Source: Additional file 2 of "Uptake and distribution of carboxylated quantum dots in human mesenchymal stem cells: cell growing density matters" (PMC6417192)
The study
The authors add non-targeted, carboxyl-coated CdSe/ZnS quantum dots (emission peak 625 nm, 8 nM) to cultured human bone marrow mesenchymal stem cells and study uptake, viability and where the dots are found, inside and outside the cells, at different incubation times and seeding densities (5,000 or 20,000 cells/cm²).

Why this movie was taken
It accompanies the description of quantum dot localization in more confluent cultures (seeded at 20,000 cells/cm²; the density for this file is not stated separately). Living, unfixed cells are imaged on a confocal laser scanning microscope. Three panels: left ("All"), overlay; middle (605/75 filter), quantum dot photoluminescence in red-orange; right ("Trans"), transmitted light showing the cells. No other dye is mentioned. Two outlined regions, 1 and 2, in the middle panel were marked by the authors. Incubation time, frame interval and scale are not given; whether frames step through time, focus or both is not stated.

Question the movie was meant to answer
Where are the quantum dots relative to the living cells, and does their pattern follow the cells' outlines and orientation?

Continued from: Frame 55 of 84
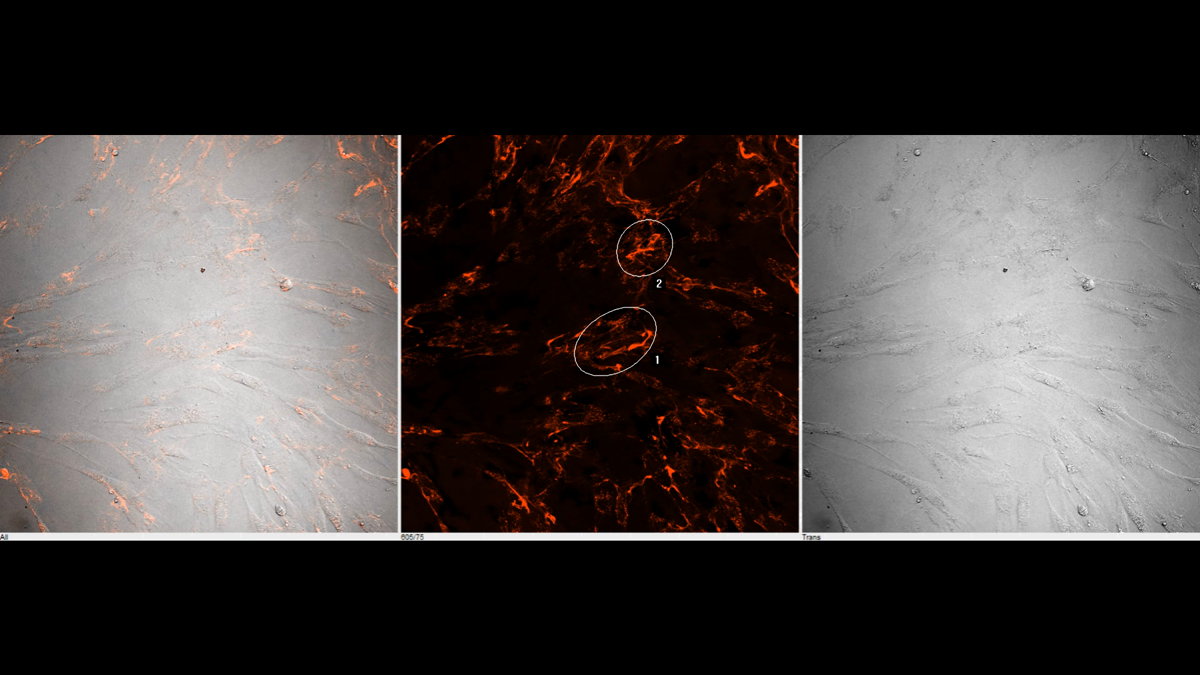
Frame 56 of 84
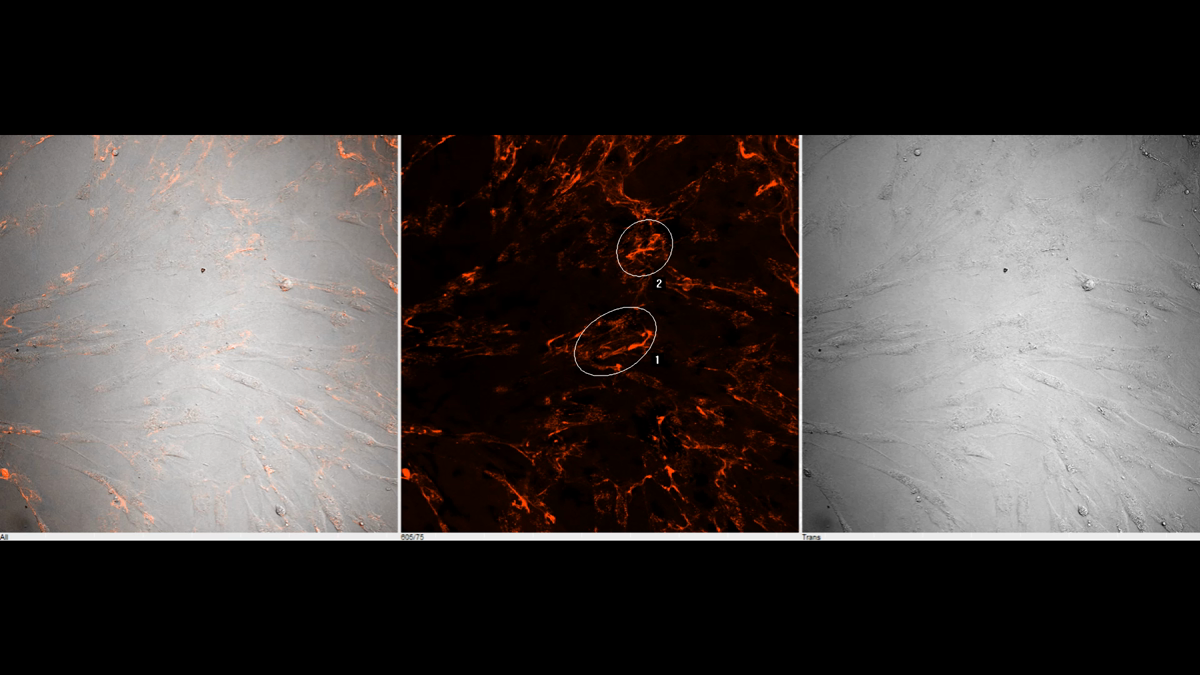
The mesenchymal stem cells stay attached, spread and aligned over this single step, and the quantum dots show no visible uptake, release or redistribution: the strands in region 1, the tangle in region 2 and the finer grains all keep their places. What changes is how the cell granules refract light. In the cells below region 2, several dark granules become brighter with darker rims while staying where they were, and the fine texture of the flat cells nearby shifts too.

Vesicles and lipid droplets act as tiny lenses, so a small focus step can turn them from dark to bright without moving them. That explains the change better than transport, which would displace granules, although some jostling in the finest texture cannot be excluded. The dot pattern persists through the step, so it still cannot place the dots inside or outside the cells.

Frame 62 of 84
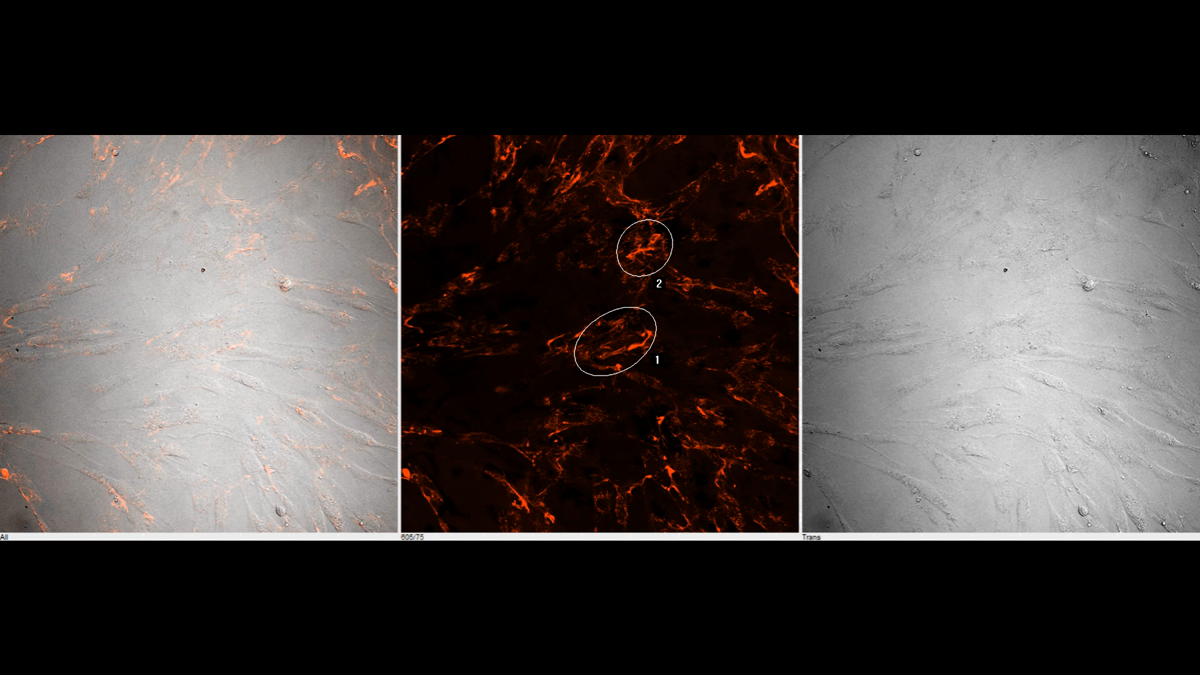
The mesenchymal stem cells stay attached and aligned over the one new scan in this interval. Strands in regions 1 and 2 keep their shapes and places, and in the cells below region 1 the granules remain grouped in the same thick central parts, with long curved edges that neither advance nor retract. The spindle cell far to the left of region 2 is an exception: the dot clumps beside it advance by about 0.2% of the field width, continuing in the same direction as before, as slow crawling would.

The granules' texture within those thick parts differs between the two scans although the groups stay put. Jostling of lysosomes or lipid droplets near the nucleus could do this, as could a small focus change; no single granule can be followed. In other work small endocytic vesicles travel visibly within seconds to minutes, so the gap between scans may be too long to catch their paths. The dots still follow the cells' orientation, without revealing which side of the membrane they occupy.

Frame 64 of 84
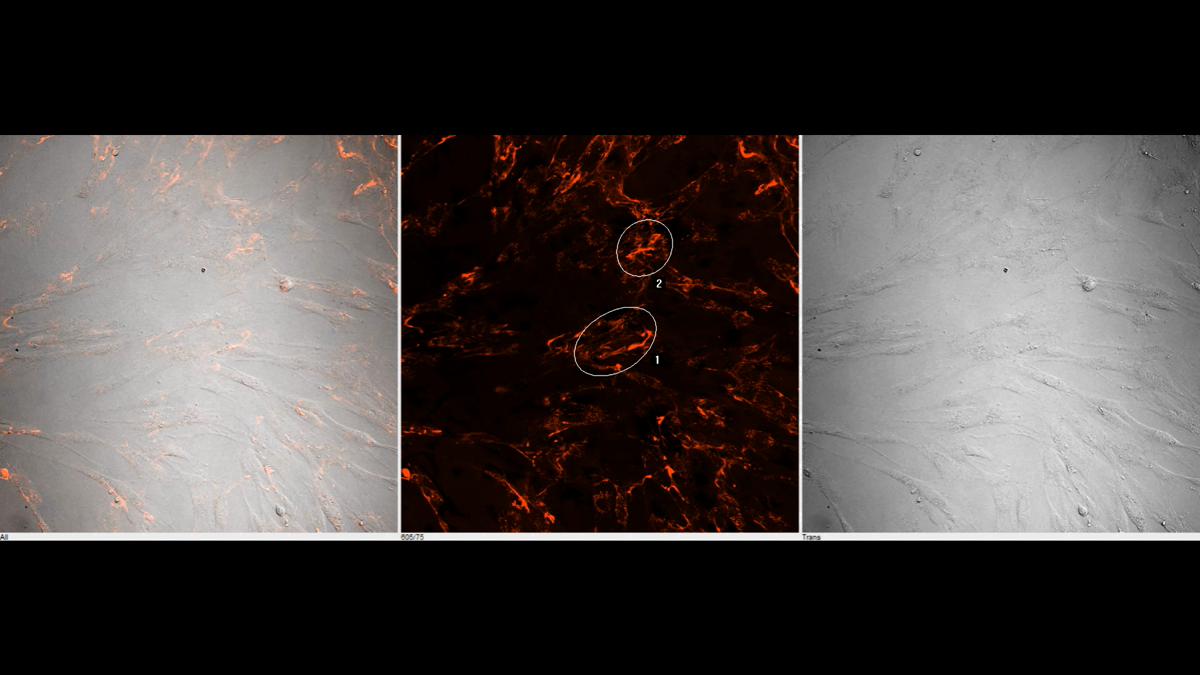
The mesenchymal stem cells stay attached, spread and aligned, and the quantum dots show no visible uptake, release or redistribution; regions 1 and 2 keep their strands. The change comes in one step at the end: granules in the cells left of and below region 1 lose contrast while staying grouped in the same thick parts, and long cell edges look paler and softer without retracting. The transmitted-light background evens out at the same moment, even in cell-free spaces, so illumination or focus changed rather than the cells.

This adds a caution to my focus readings at frames 26 and 31. A large focus step should dim some dot strands and reveal others, because confocal sections are thin, yet none visibly does so. Either the steps are small or part of the change is only illumination. The dots still follow the cells' orientation, but nothing here places them above, below or inside the cells.

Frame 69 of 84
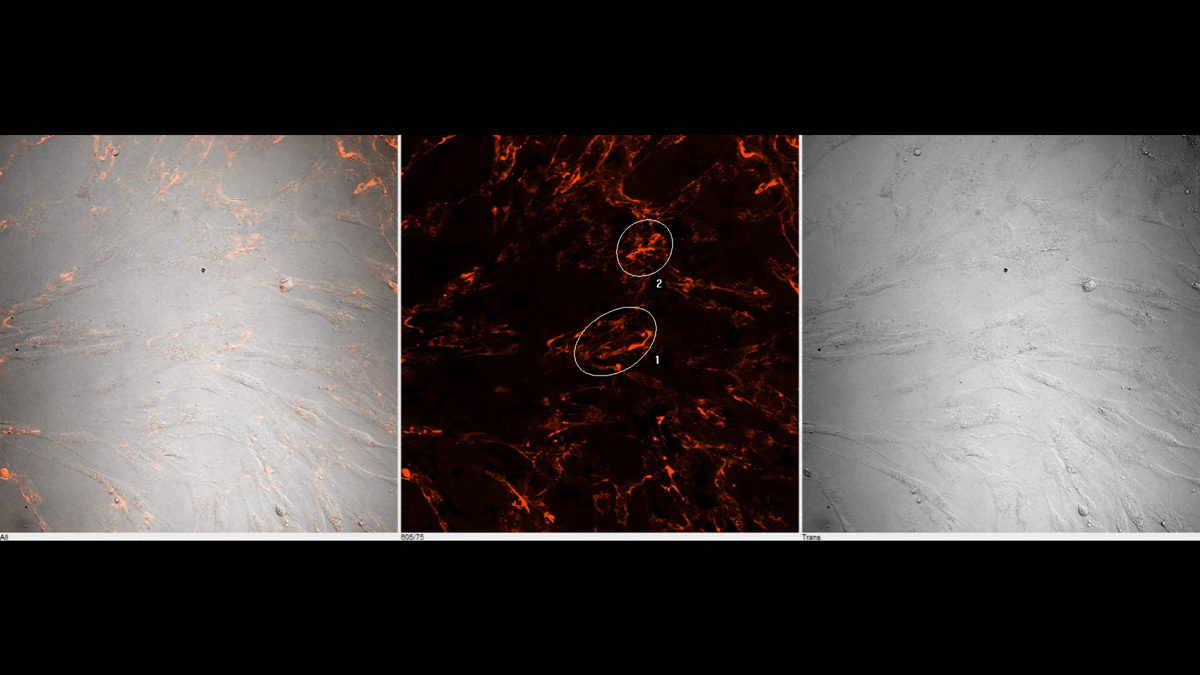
The mesenchymal stem cells stay attached, spread and aligned, and the quantum dots show no visible uptake, release or redistribution. The cells hold steady for most of the interval, then change in one step at the end. Granules in the flat cell at and beside region 2 become crisper around a smoother, rounded area that could be its nucleus, while a dark granule in a cell beyond the compact body fades.

Illumination alone would not sharpen one cell and soften another, so this step favours a small focus shift through cells whose contents lie at different heights. Organelle movement could add to it, but no granule can be followed along a path. The tangle in region 2 overlies this granular cytoplasm, which fits vesicles in a thin cell but equally dots on its surface or underlying matrix. Because the tangle does not change with the step, its height within the cell layer remains unknown.

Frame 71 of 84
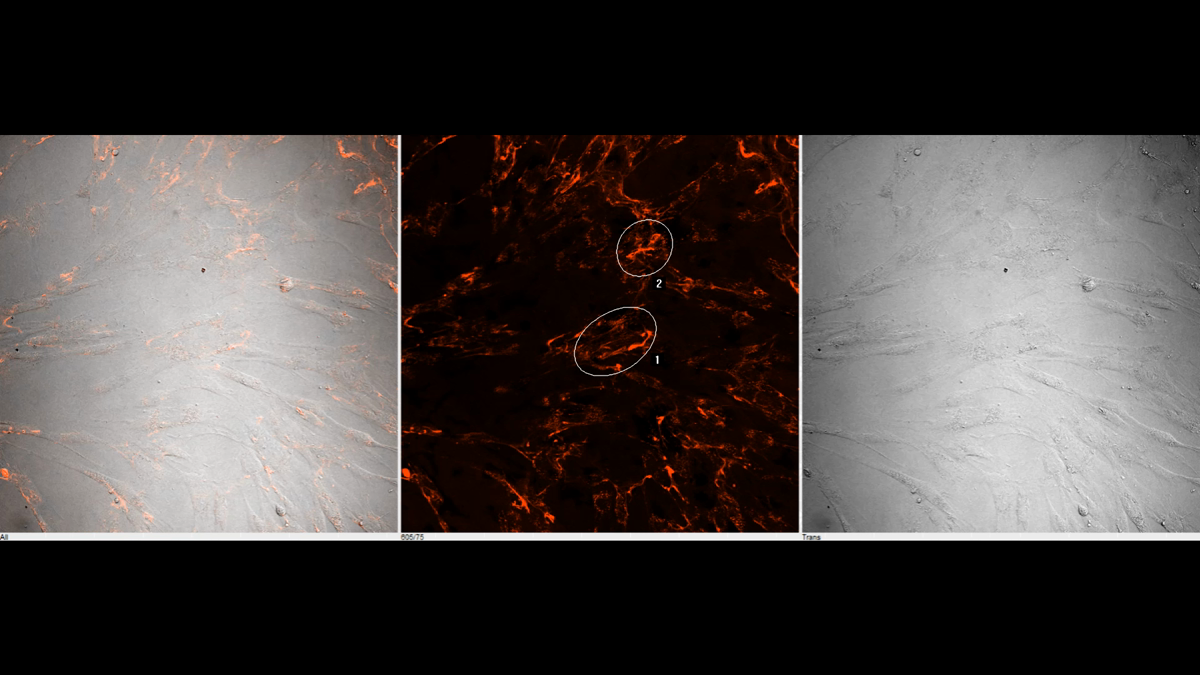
The mesenchymal stem cells and the quantum dots show no change because the view repeats the scan of frame 69, so this interval cannot test vesicle transport or cell movement.

The held view does add detail about the elongated cells left of region 1. There the dots form short, broken, grainy rows parallel to the cells' long axis, intermediate between the continuous strands in region 1 and the grains around a dark centre left of region 2. Such rows could be vesicles lined up along the cytoskeleton of a stretched cell, or dots scattered along matrix fibres or membrane ridges with the same alignment. Because the shapes grade into one another, shape alone does not sort the dots cleanly into two pools. The dots follow cell orientation here too, but their side of the membrane remains unresolved.

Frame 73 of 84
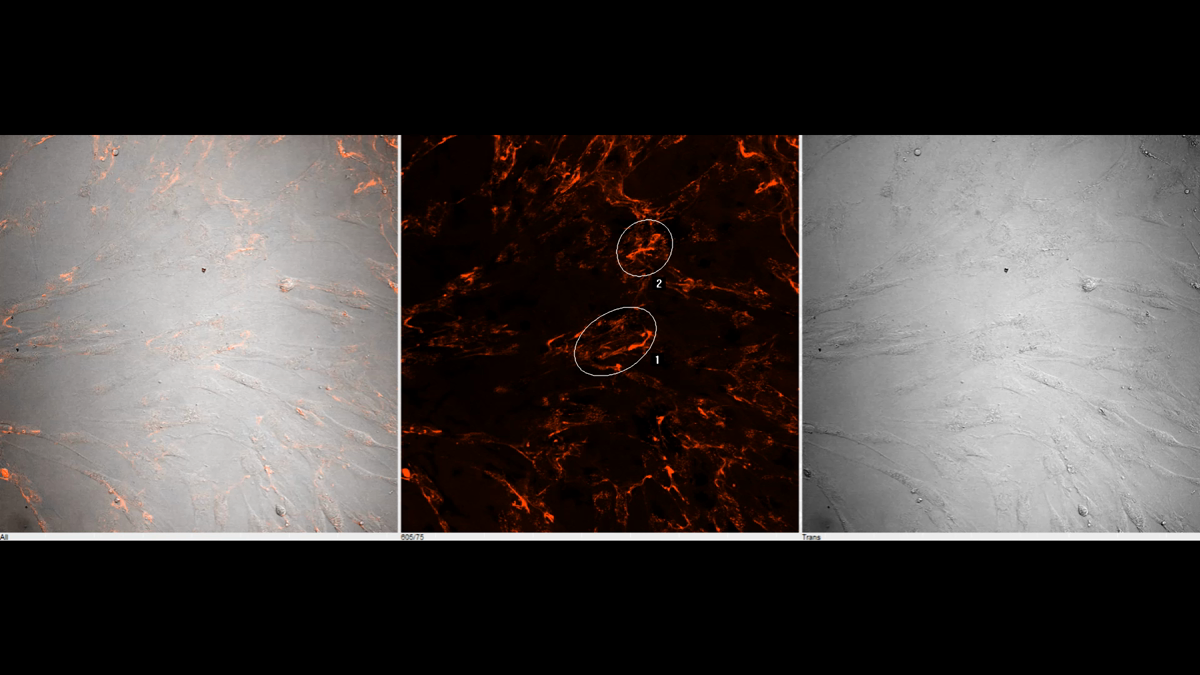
The mesenchymal stem cells stay attached and aligned, and the quantum dots keep their main strands. The compact refractile body near region 2 changes most: it has lost most of its remaining dark rim and now looks pale, granular and broader toward the cell it sits on, as a rounded cell flattening would. Granules below region 1 become brighter but keep their positions, and a thin edge running from the elongated cells left of region 1 toward the granular cell inside it becomes easier to trace. The dark speck away from the cells changes outline too and the background light shifts, so a small focus or illumination step probably contributes to all of these.

The clearer edge suggests that these neighbours meet or overlap end to end, as aligned stem cells often do when crowded. The dot strand leaving region 1 toward the elongated cells lies close to this edge and runs roughly with it. Dots could be held on membrane or matrix where the cells meet, or in vesicles along a thin process; the match again supports cell-guided orientation, not a particular side of the membrane.

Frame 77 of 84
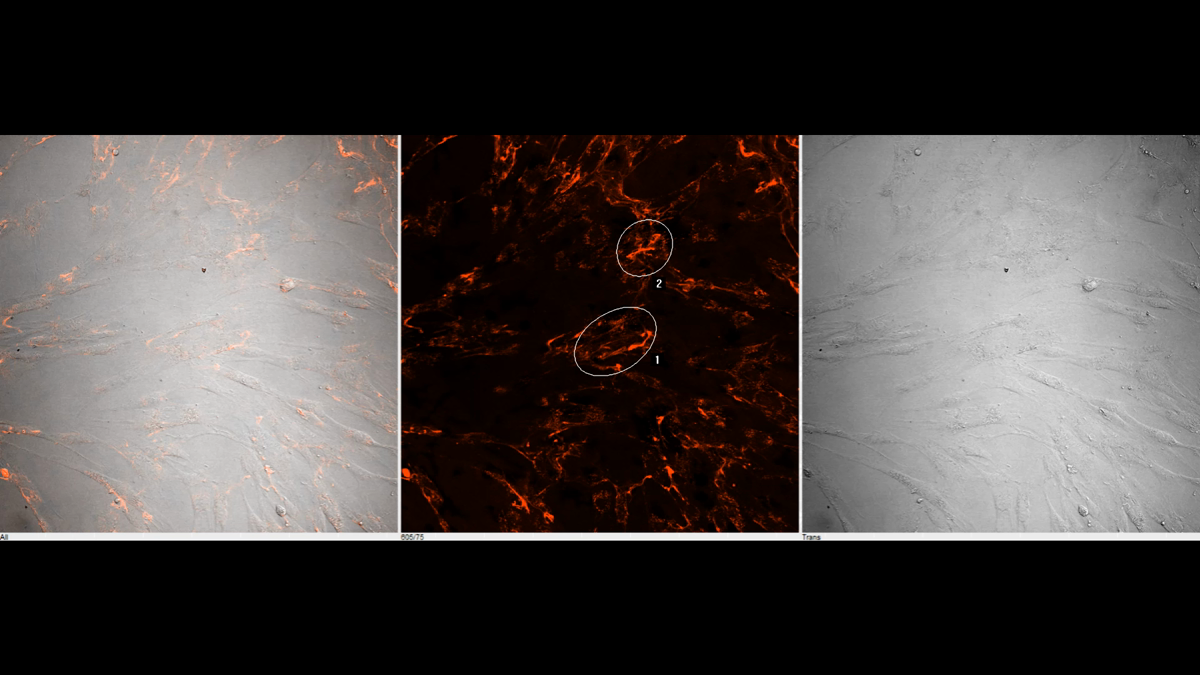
The mesenchymal stem cells stay attached and aligned in the one new scan of this interval, and the quantum dots keep their main strands; the clumps beside the spindle cell far to the left of region 2 now barely advance. Granules in the cells below and left of region 1 soften while their long curved edges keep their course, and small isolated particles between the cells darken in place, which fits a small focus change.

The compact body near region 2 does not return to its earlier round, refractile state. It stays pale, with almost none of its early dark rim, and its outline smooths and tapers toward the elongated cell beside it. A cell settling and flattening onto its neighbour would look like this, although a body slipping out of focus could contribute. Dots still mark its rim, so they have stayed with this body while its shape changed, on its surface or just beneath it.

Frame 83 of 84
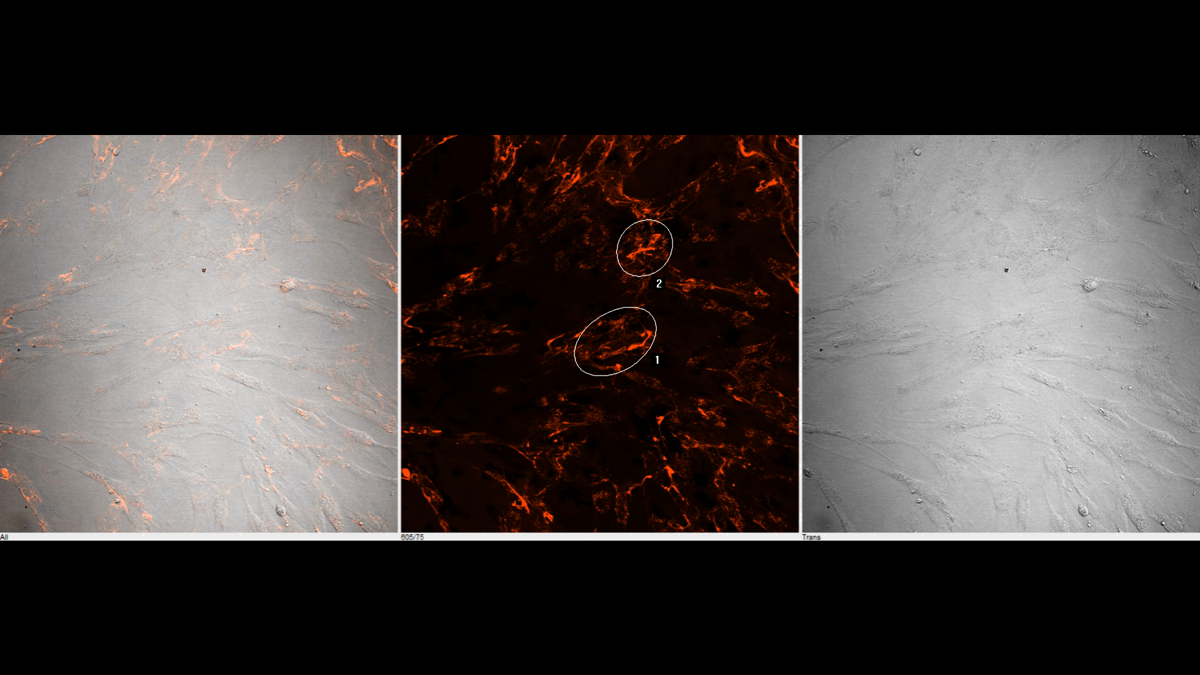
The mesenchymal stem cells stay attached and aligned to the end. The last new scan brings little: the compact body near region 2 keeps its pale, tapered form, the crawling spindle cell has nearly stopped, and a tiny dark particle appears in the open space beneath the body and stays put, probably debris settling or coming into focus.

Across the movie the dot pattern deforms slowly and does not return. The clumps beside the spindle cell have moved about 3% of the field width, strand networks among other cells about 1%, each in its own direction, while the strands in regions 1 and 2 have moved less than half a percent. Lateral shifts that accumulate in different directions mean that time is passing and cells are pulling or carrying the dots; focus steps alone would not do this. Dots stay on cell bodies, edges and processes and follow the cells' orientation, and open spaces hold few. The continuous strands most resemble dots on matrix or cell edges, and the grains could be endocytic vesicles. Proving either would need a membrane or matrix marker.

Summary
Mesenchymal stem cells grip the dish, align as they crowd and build fibrous matrix; in other work they assemble fibronectin fibrils within a day and pull on them (PMC3741624), and skin stem cells take up carboxylated quantum dots mainly by clathrin-mediated endocytosis (PMC5480321). Here the dots are already on the culture at frame 1, as branching strands, grainy rows and clusters, and no new uptake is seen. The movie consists of about 20 separate scans, each held for roughly four frames, so the sudden steps in the cells are simply new scans.

The pattern deforms slowly and does not go back. Dot clumps beside a crawling spindle cell far to the left of region 2 move about 3% of the field width, other strand networks about 1% in various directions, and the strands in regions 1 and 2 less than half a percent. Such sideways, cumulative shifts mean the frames step through time. Granule clarity also varies, probably with small focus changes. The compact refractile body near region 2 steadily loses its dark rim and tapers, without reverting; it is probably flattening, though focus may add to this. Faint and moderate signal dims, mostly between frames 26 and 57, through bleaching, defocus or dots moving away. No clock is shown, so rates are unknown.

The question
The movie answers this partly. The dots do follow cell outlines and orientation: strands and rows run along elongated cells, edges and processes, while open spaces hold few. Where cells shift, the dots overlying them tend to shift the same way. The match is incomplete, because some clear cell edges carry little signal and some strands branch without tracing an obvious edge.

The side of the membrane is not resolved. Continuous, branching strands suggest dots on pericellular matrix or cell surfaces. Grains change arrangement more from scan to scan than strands do, as vesicles might, but they are also fainter. The same study's stained 24 h stack shows granular dot clusters beside nuclei. In its trypsin movie, dot-bearing strands still span the gap between cells while grains crowd together inside a contracting cell. Both fit two pools, without proving which is which here.

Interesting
1. Neighbouring cells retain very different amounts of dots: several long, curved cells below and to the right of region 1 have sparse signal beside heavily decorated ones (frames 1, 55). They may differ in matrix secretion, uptake or height. I am fairly sure of the pattern, not the cause. Fibronectin staining with full focus stacks would test it.

2. The strands branch and join like a secreted fibre network, and some are displaced locally. In live bone-cell cultures, cell motion stretches and distorts collagen fibrils (PMC6759523), so the dots may be marking matrix that cells pull on. I am moderately confident. Co-staining matrix, removing cells while leaving matrix behind, and inhibiting myosin would test it.

3. As the spindle cell's granular body draws away from its rear, a thin dot-bearing strand behind it grows longer (frames 1 to 83). The dots may be marking a stretched tail, or a matrix fibre the cell is pulling. I am fairly confident of the movement, less so of what the strand is. A membrane dye with timed stacks would separate these.

